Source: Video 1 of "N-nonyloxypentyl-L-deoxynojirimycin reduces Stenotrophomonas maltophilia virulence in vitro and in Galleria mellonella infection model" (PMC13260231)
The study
The authors test whether an iminosugar compound, L-NPDNJ, changes the properties of the opportunistic bacterium Stenotrophomonas maltophilia (reference strain K279a) and its interaction with host cells. One set of tests puts cell-free, filtered culture supernatant from the bacteria on layers of human lung epithelial cells.

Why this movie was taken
It is the condition with supernatant from K279a grown without the compound; companion movies show supernatant from compound-treated bacteria and serum-free medium alone. A549 cells were plated at 100,000 per square cm, grown 16–18 h to a confluent layer, kept 6 h in serum-free DMEM, then given the supernatant diluted 1:8. No live bacteria were added. Single panel, phase contrast, 10x objective, no fluorescent marker, 37 °C and 5% CO2. Filmed for 2.5 h; the paper says one image every 10 min, but the file has 31 frames, which would fit about 5 min per frame, so the interval is uncertain. No clock is printed. Scale bar 50 µm.

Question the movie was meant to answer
Does the A549 cell layer, or the shape of its cells, change during exposure to this supernatant, and if so how, when and where?

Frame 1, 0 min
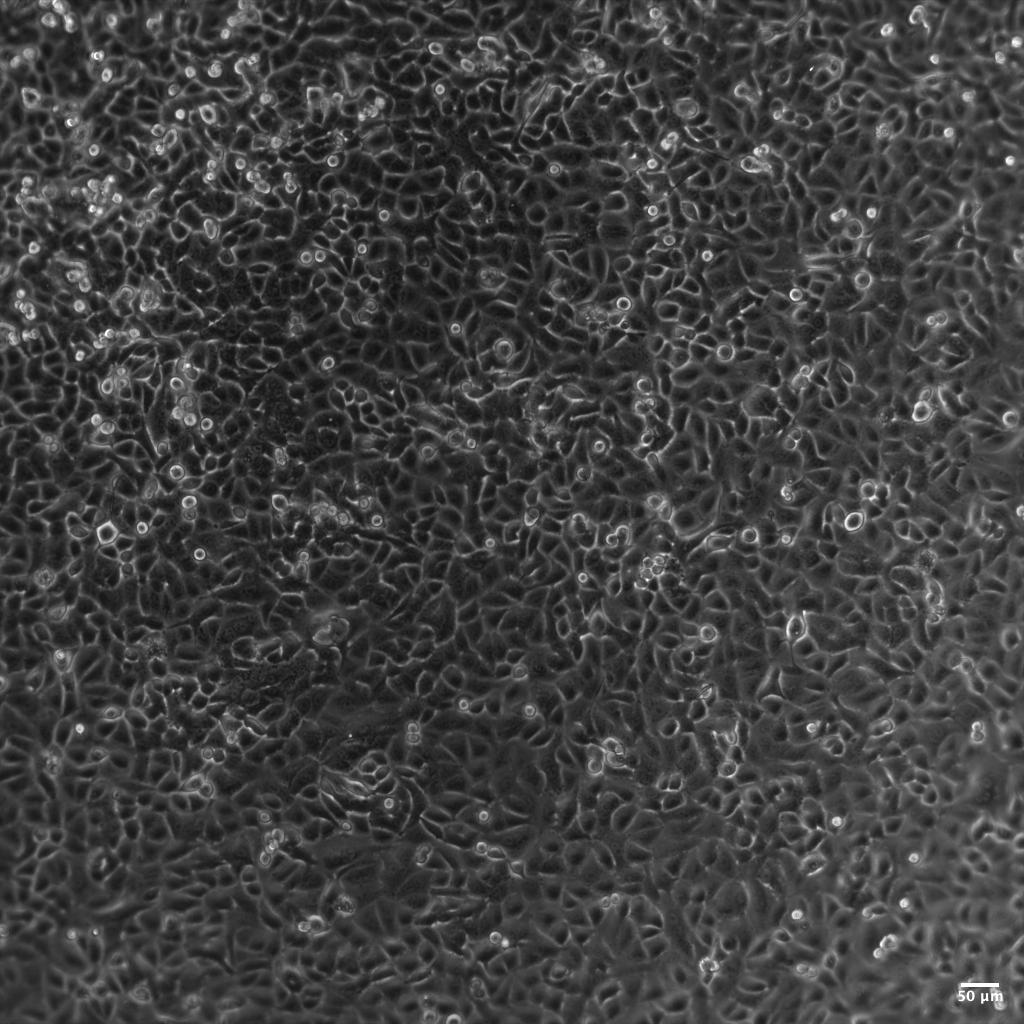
The A549 cells, a human lung adenocarcinoma line with alveolar type II traits, form a confluent sheet at the start of the exposure. Such cells normally stay flat by balancing actomyosin tension against two sets of anchors: integrin adhesions to the matrix below and cadherin junctions to their neighbours. Cutting either set should let that tension pull the cells inward, leaving gaps or lifting the sheet.

With no live bacteria present, the experiment probes only what K279a released into its medium. In other work, S. maltophilia secretes serine proteases (StmPr1–3) through its Xps type II system, and these degrade matrix proteins such as fibronectin and make A549 cells round up and detach; purified StmPr1 also degrades E-cadherin (PMC7053507). They are the likely candidates here, but the movie cannot identify the active factor. Six hours without serum probably also removed antiproteases that might have slowed them, although K279a supernatant can itself degrade alpha-1 antitrypsin (PMC6789491).

For now the sheet looks intact: polygonal cells tile the surface, separated only by thin phase-bright borders, without obvious wide bare areas. Cell size and packing vary somewhat. The scattered bright, round cells, most clustered in the close-up region, could be mitotic, dying or loosely attached on top of the layer. Because they are already present, later rounding must be judged against this baseline.

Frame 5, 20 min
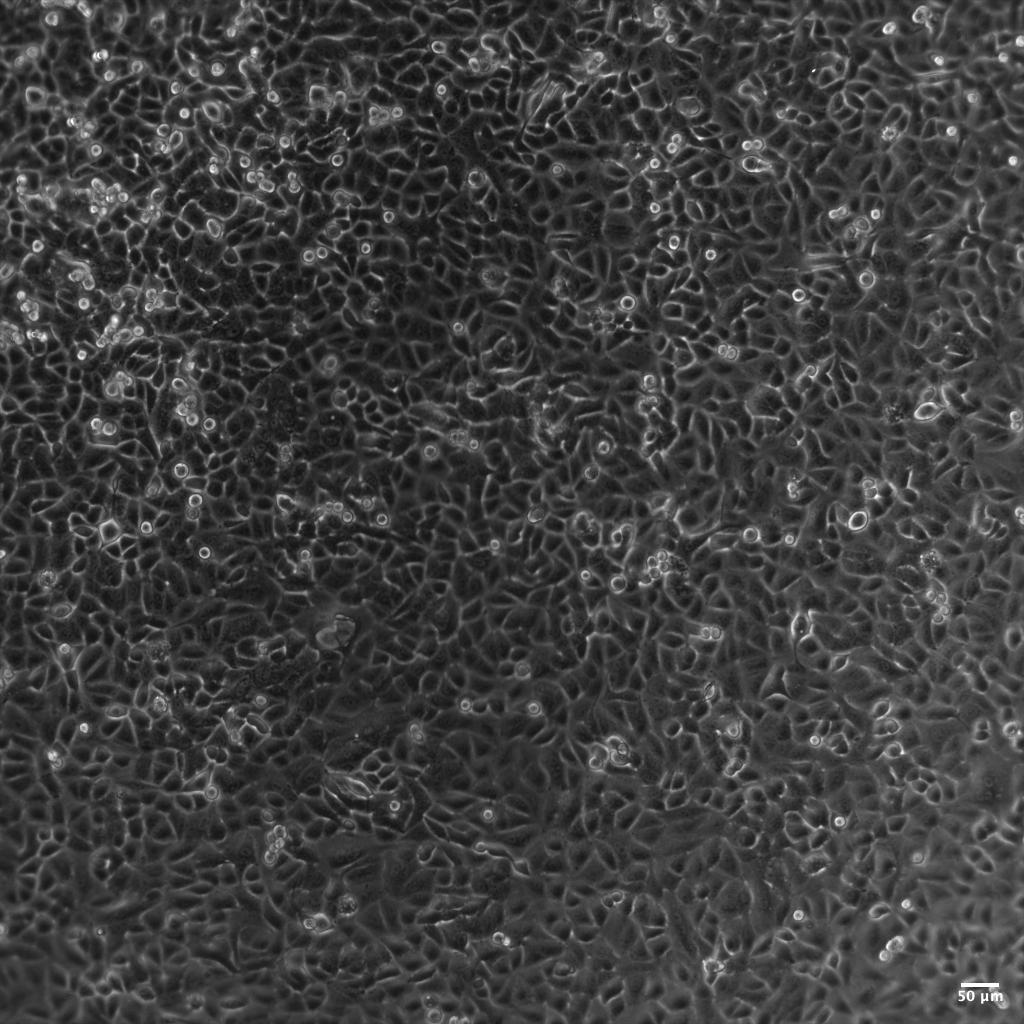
The A549 sheet still holds against the supernatant after 20 min. Cells remain polygonal and in contact with the same neighbours, and no gap or retracting edge has opened, so adhesions still balance contractile tension. If secreted proteases are already cutting matrix or junction proteins, the loss is below what deforms the layer; a lag while anchors are depleted is plausible, but unchanged shape does not prove there is no molecular damage.

Some cells are probably still dividing. At least two single round cells, both in the half of the field away from the close-up, have become tight pairs of smaller round cells, as expected from cytokinesis. In the close-up, another round cell looks dimmer but keeps its closed circular rim, so it has not respread; a slight focus change would explain the dimming. The new pairs favour mitosis for part of the baseline rounded population, although the persistent bright clusters may still be dying or loosely attached cells. Isolated rounding should therefore not yet be counted as a toxic response.

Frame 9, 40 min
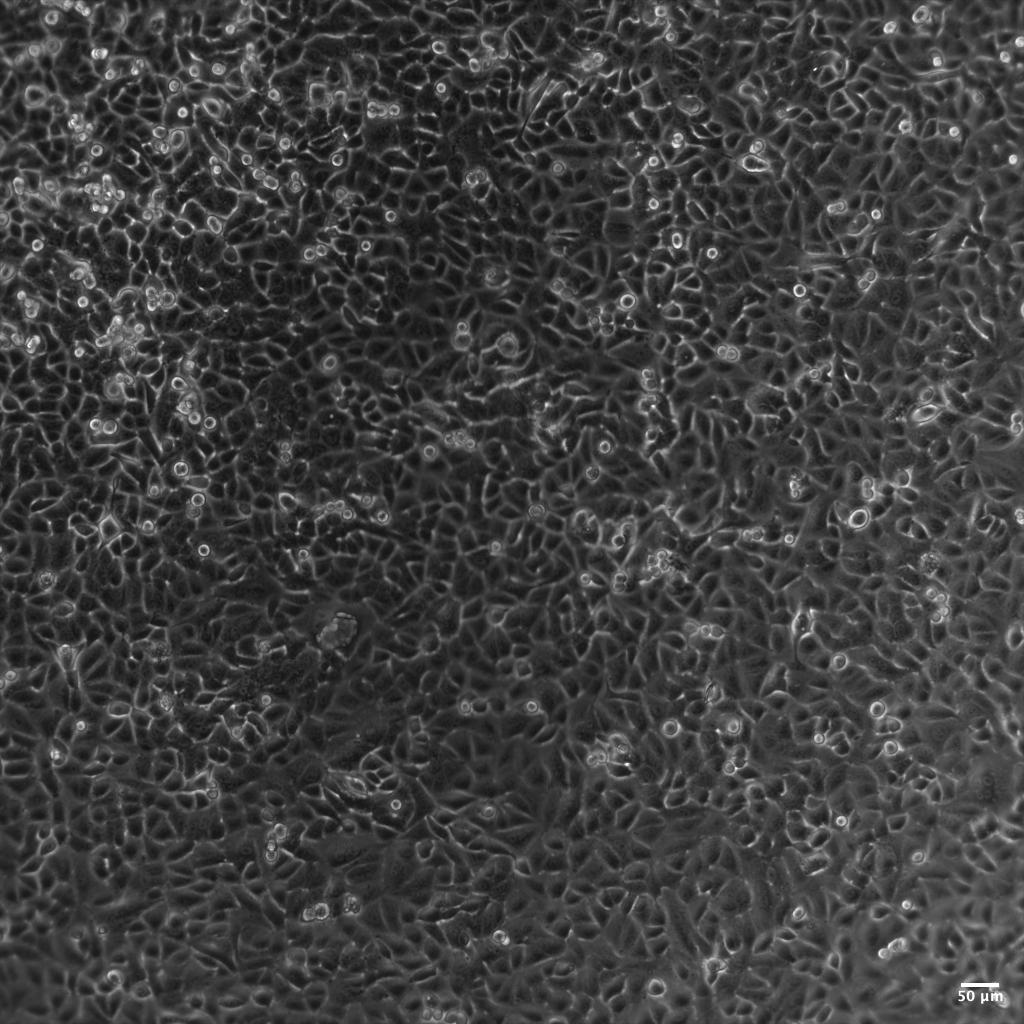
The A549 sheet still resists the supernatant at 40 min: neighbours stay joined, cells remain polygonal, and no tear or retracting front has opened. Any cleavage of matrix or junction proteins therefore remains below the level at which contractile tension reshapes the whole layer.

Cell turnover continues within it. A few well-separated cells, mostly in the half away from the close-up, have rounded up while their neighbours stay flat, whereas at least two formerly single round cells there are now tight pairs. Rounding alongside paired daughters fits mitosis better than a toxin acting on everyone, although early loss of adhesion in individual cells cannot be excluded.

In the close-up, one cluster of smooth round cells becomes irregular and grainy, and a large smooth bulge on a cell below that region gives way to a crumpled mass. These cells are probably blebbing or dying, which supports a mixed baseline population; whether the supernatant contributes needs the medium-only control.

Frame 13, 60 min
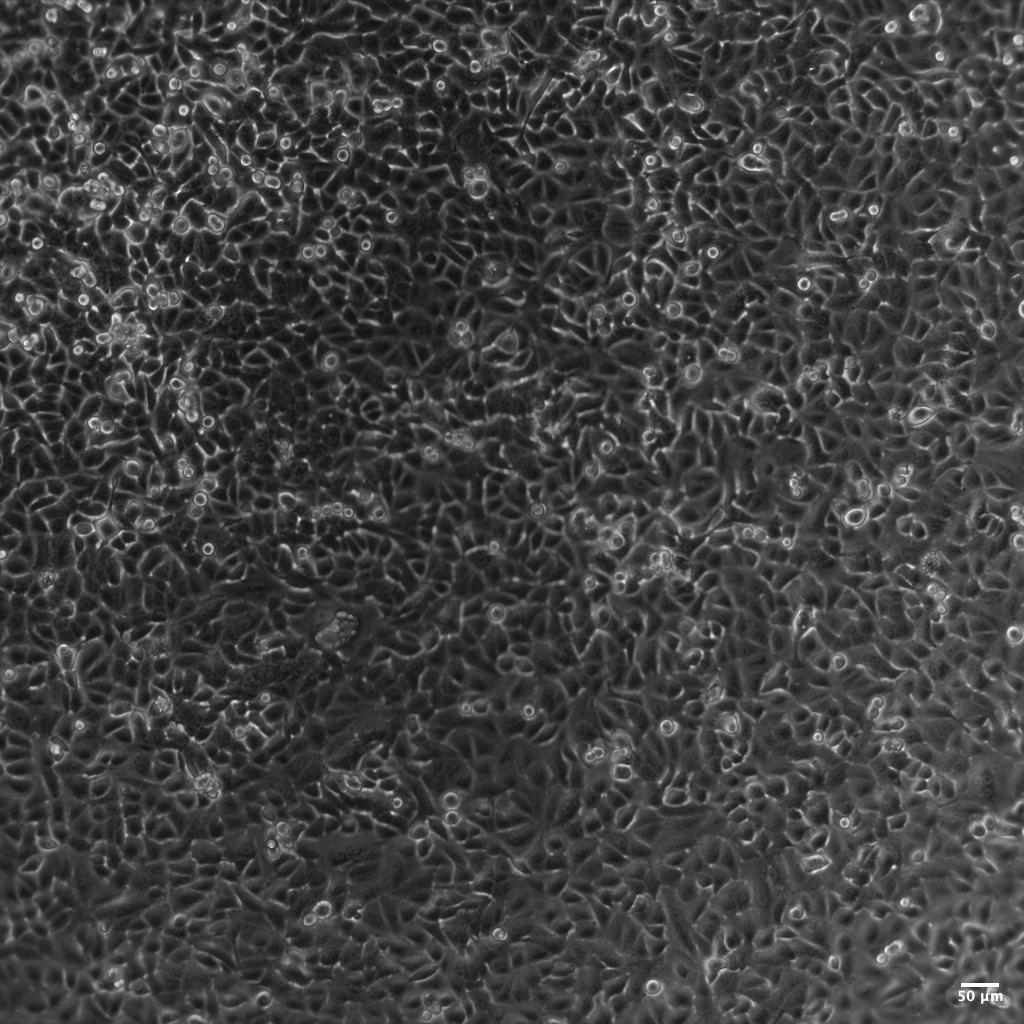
The A549 sheet is still joined at 60 min, but its cells are probably beginning to draw in. Cell borders are becoming thicker and brighter all over the field: their contrast has risen by about 8% since 25–35 min, with no region leading clearly. In phase contrast this fits cell margins becoming taller as flat cells start to contract. The medium-only layer shows no such rise over the same time, so an effect of the supernatant is more likely than ageing of the culture. No gap has opened, so adhesions still carry the load.

Individual cells go further. In the close-up, a spindle-shaped cell toward the outer edge of the field shortens into a ball over about 10–15 min, and at least two other cells round up in place without leaving an obvious gap beside them. Mitotic entry and proteolytic loss of anchors would look alike at this stage; division or respreading would favour the first, persistent rounding and spread to neighbours the second.

Division certainly remains possible, because a smooth round cell in the close-up pinches at about 50 min and becomes two touching round cells by 55–60 min, as expected from cytokinesis, and below the close-up another round cell becomes a pair. Overt coordinated retraction has not begun.

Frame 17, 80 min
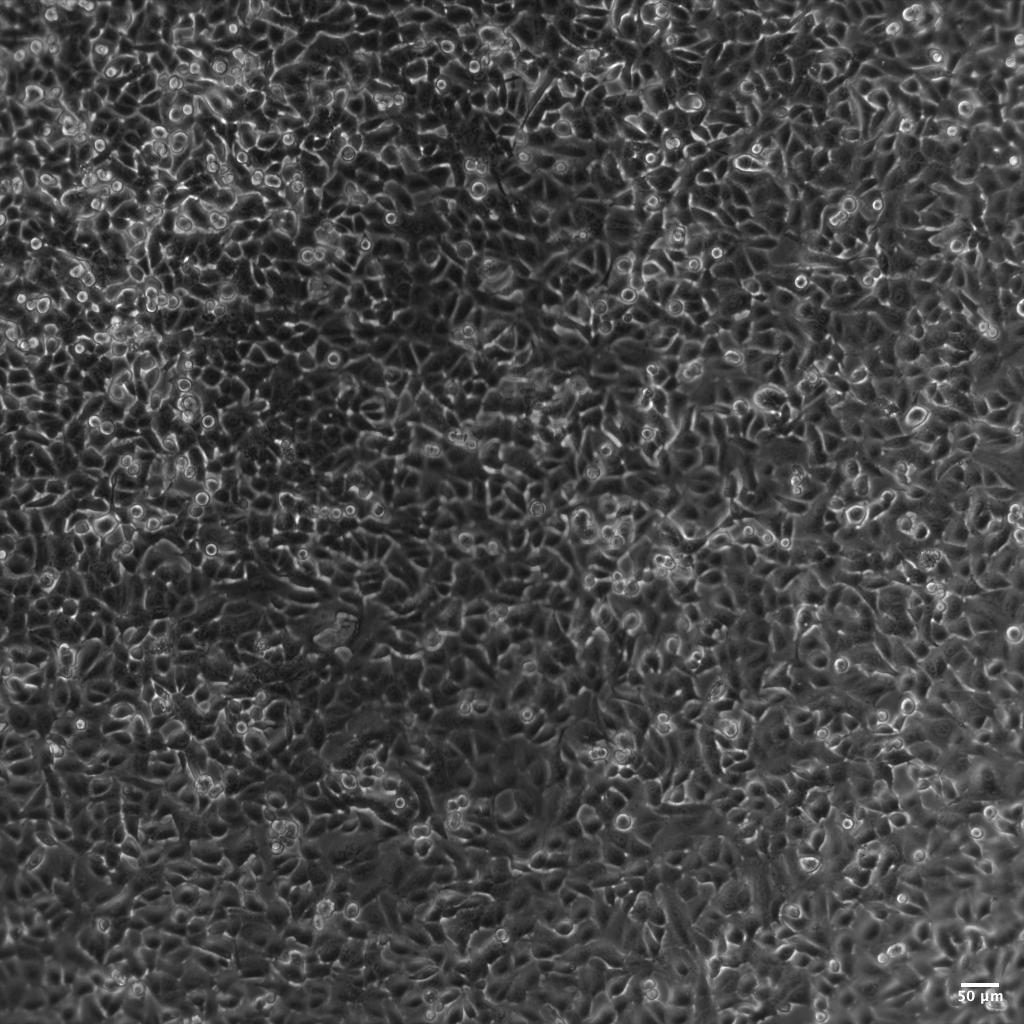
The A549 layer is tightening everywhere by 80 min, and local tension now exceeds adhesion in at least one place. In the lower close-up, a patch of smooth, featureless floor about 30 µm across has opened from around 75 min as the surrounding cells draw back. Elsewhere neighbours remain joined, so this is a first local failure rather than general retraction.

The bright, thick borders first seen at 60 min are stronger in every part of the field, about 16% above the early level, while the medium-only layer has not changed in this way. They therefore probably reflect cells becoming taller at their margins under contraction, not simply a focus change. Beyond the inner edge of the close-up, narrow dark lines appear beside elongated cells. These are probably thin, stretched cell processes rather than gaps, because they lack the smooth, even look of the bare floor.

Individual cells still follow different courses. In the half of the field below the close-up, at least two single round cells become close pairs, consistent with division. In the close-up, many bright round cells and the grainy cluster persist without recruiting a spreading ring of rounded neighbours. That argues against early damage spreading outward from those dying or loosely attached cells.

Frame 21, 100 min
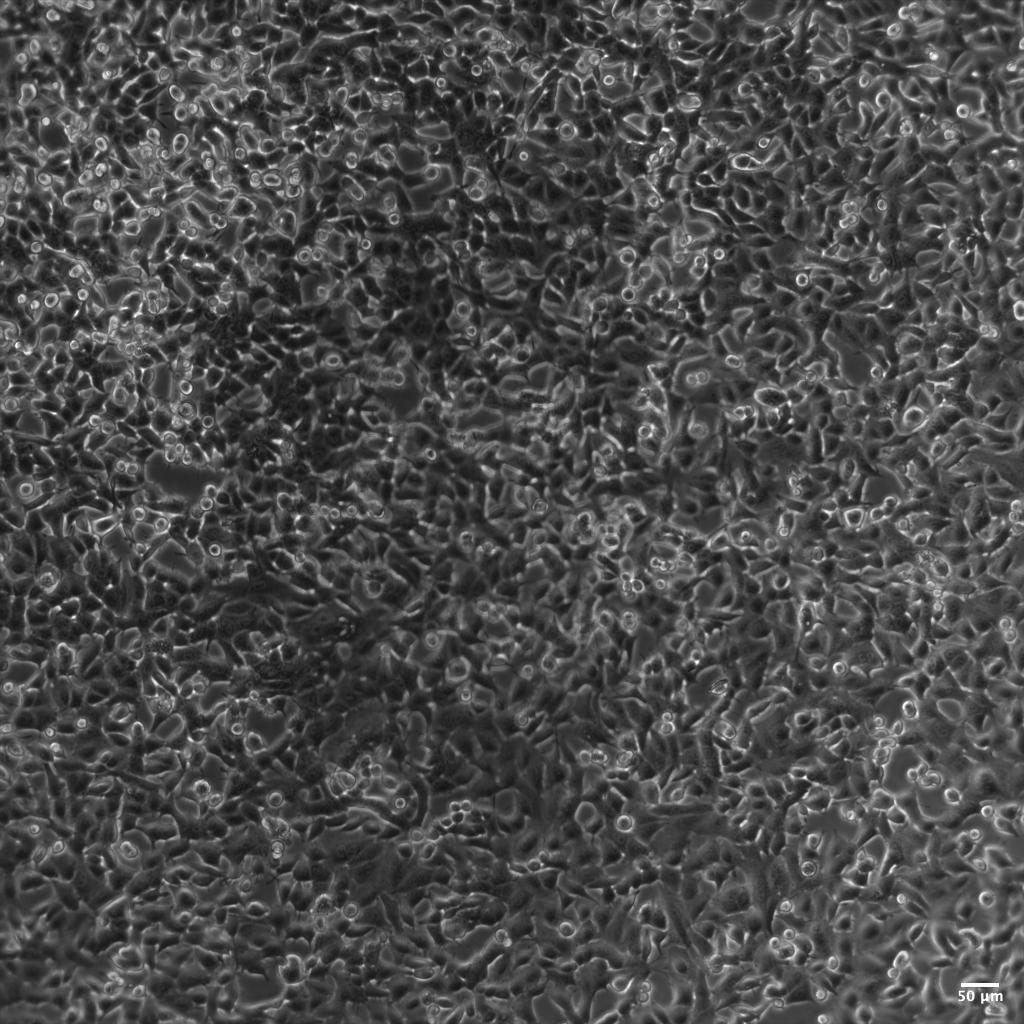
The A549 layer is now failing: contraction has overtaken adhesion, and the cells are pulling apart into bare gaps. The first opening in the lower close-up widens from about 30 µm at 80 min to about 100 µm at 100 min, with a smooth, featureless floor and bright, thickened cells along its rim. From about 90 min, smaller gaps appear there and across the rest of the field, well separated from the first, so the damage is not spreading from one site.

Many border cells remain linked as strands rather than rounding singly. Probably matrix anchors, and some junctions, are giving way while surviving contacts transmit actomyosin tension. The slow, field-wide thickening of borders followed by multifocal opening fits cumulative proteolysis reaching a mechanical threshold, but raised contractility would look similar. Mitosis cannot explain these multicellular gaps. The medium-only layer stays continuous at the same age, so starvation or imaging alone does not produce them; something in the supernatant is the likely trigger, though which component is not shown.

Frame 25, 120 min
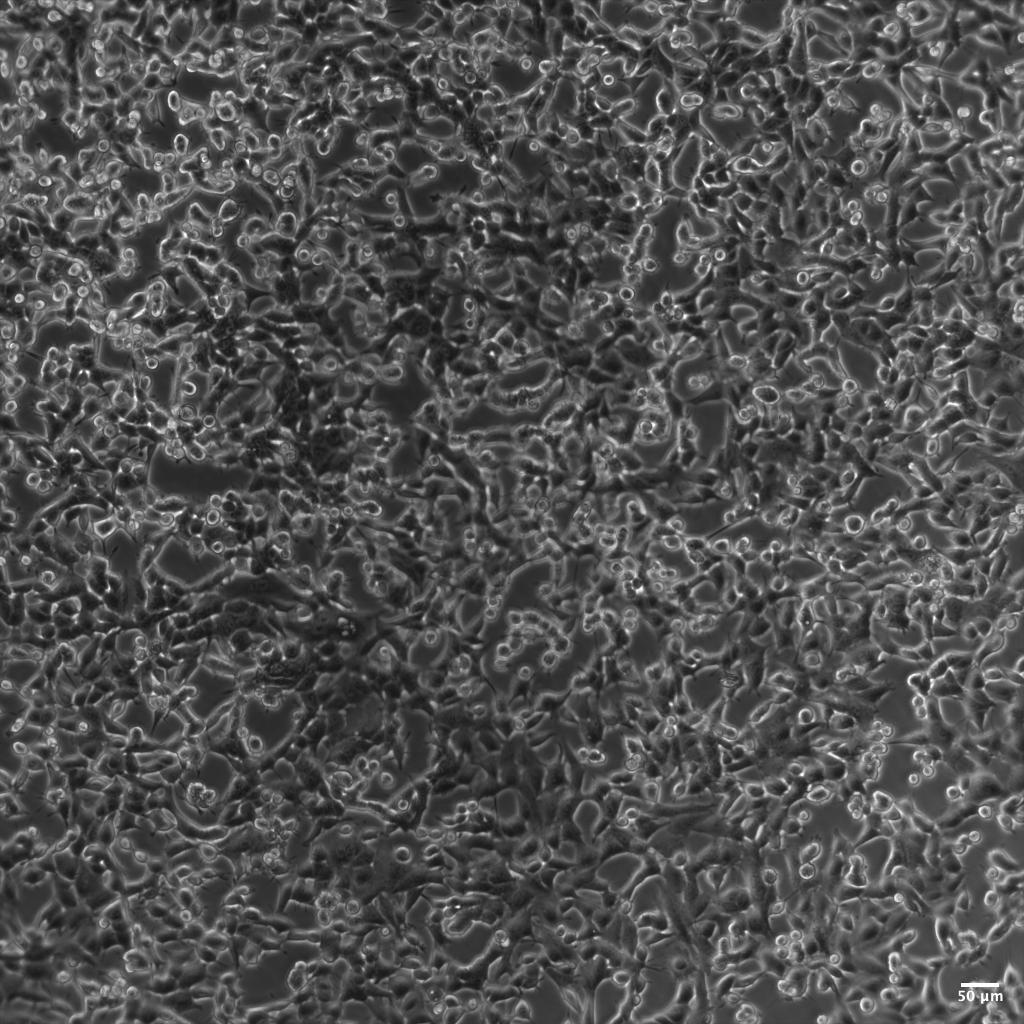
The A549 layer is turning from a perforated sheet into a net of contracted cords, as gaps grow and merge faster than cells can respread into them. In the upper close-up, small openings widen from about 105 min and join into an irregular channel by 120 min. The first large hole lengthens to roughly 130 µm mostly at one end, while its opposite edge barely moves. That edge is probably still anchored, so the rim yields where matrix adhesion is weakest.

New openings across the rest of the field strengthen the case for a factor acting everywhere, although the densely packed patch in mid close-up stays more continuous. Cells along the gaps become thick and bright-edged, some tapering to points, and many remain joined in chains. Cell–matrix anchorage is therefore probably failing before many cell–cell contacts. Bare area can grow by contraction alone; widespread floating away or death is not evident, and no gap visibly heals.

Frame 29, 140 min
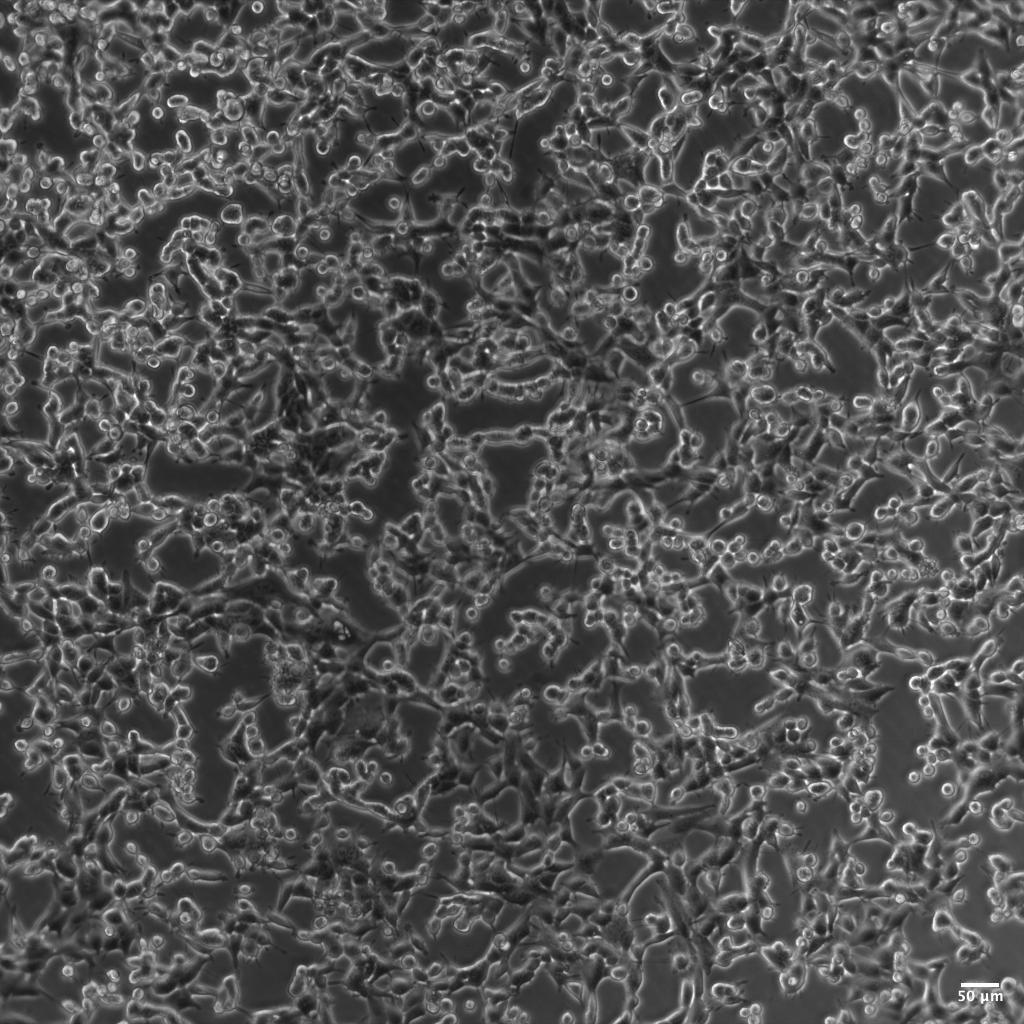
The A549 cells are losing their spread shape across most of the field, and the contracted sheet is condensing into beaded cords of rounded cells. Open bare floor roughly doubles, from about 8% to 16% of the field, and most of the new area now belongs to gaps that were already present and are joining up. In the close-up, an opening on the inner side of the lower half triples from about 800 to 2,600 µm² between 120 and 125 min, and cells beside it pull together into a lobed clump by 140 min. Another, near the lower outer corner, widens from about 1,600 to 2,600 µm² in the next 5 min. Outside the close-up, gaps merge into a long channel by about 135 min.

Adhesion is probably failing in steps: as some anchors give way, the load shifts to those left, so neighbouring cells release quickly. Some older holes barely enlarge; the first one gains only about a tenth in area, suggesting that its rim has relaxed or is held by surviving adhesions. Fine spikes and taut straight processes reach across bare floor, probably retraction fibres still pinned to the matrix. Rounded cells mostly stay in chains, so cell–cell contacts still outlast much of the matrix anchorage. Their smooth, bright outlines argue against widespread lysis, but phase contrast cannot establish viability.

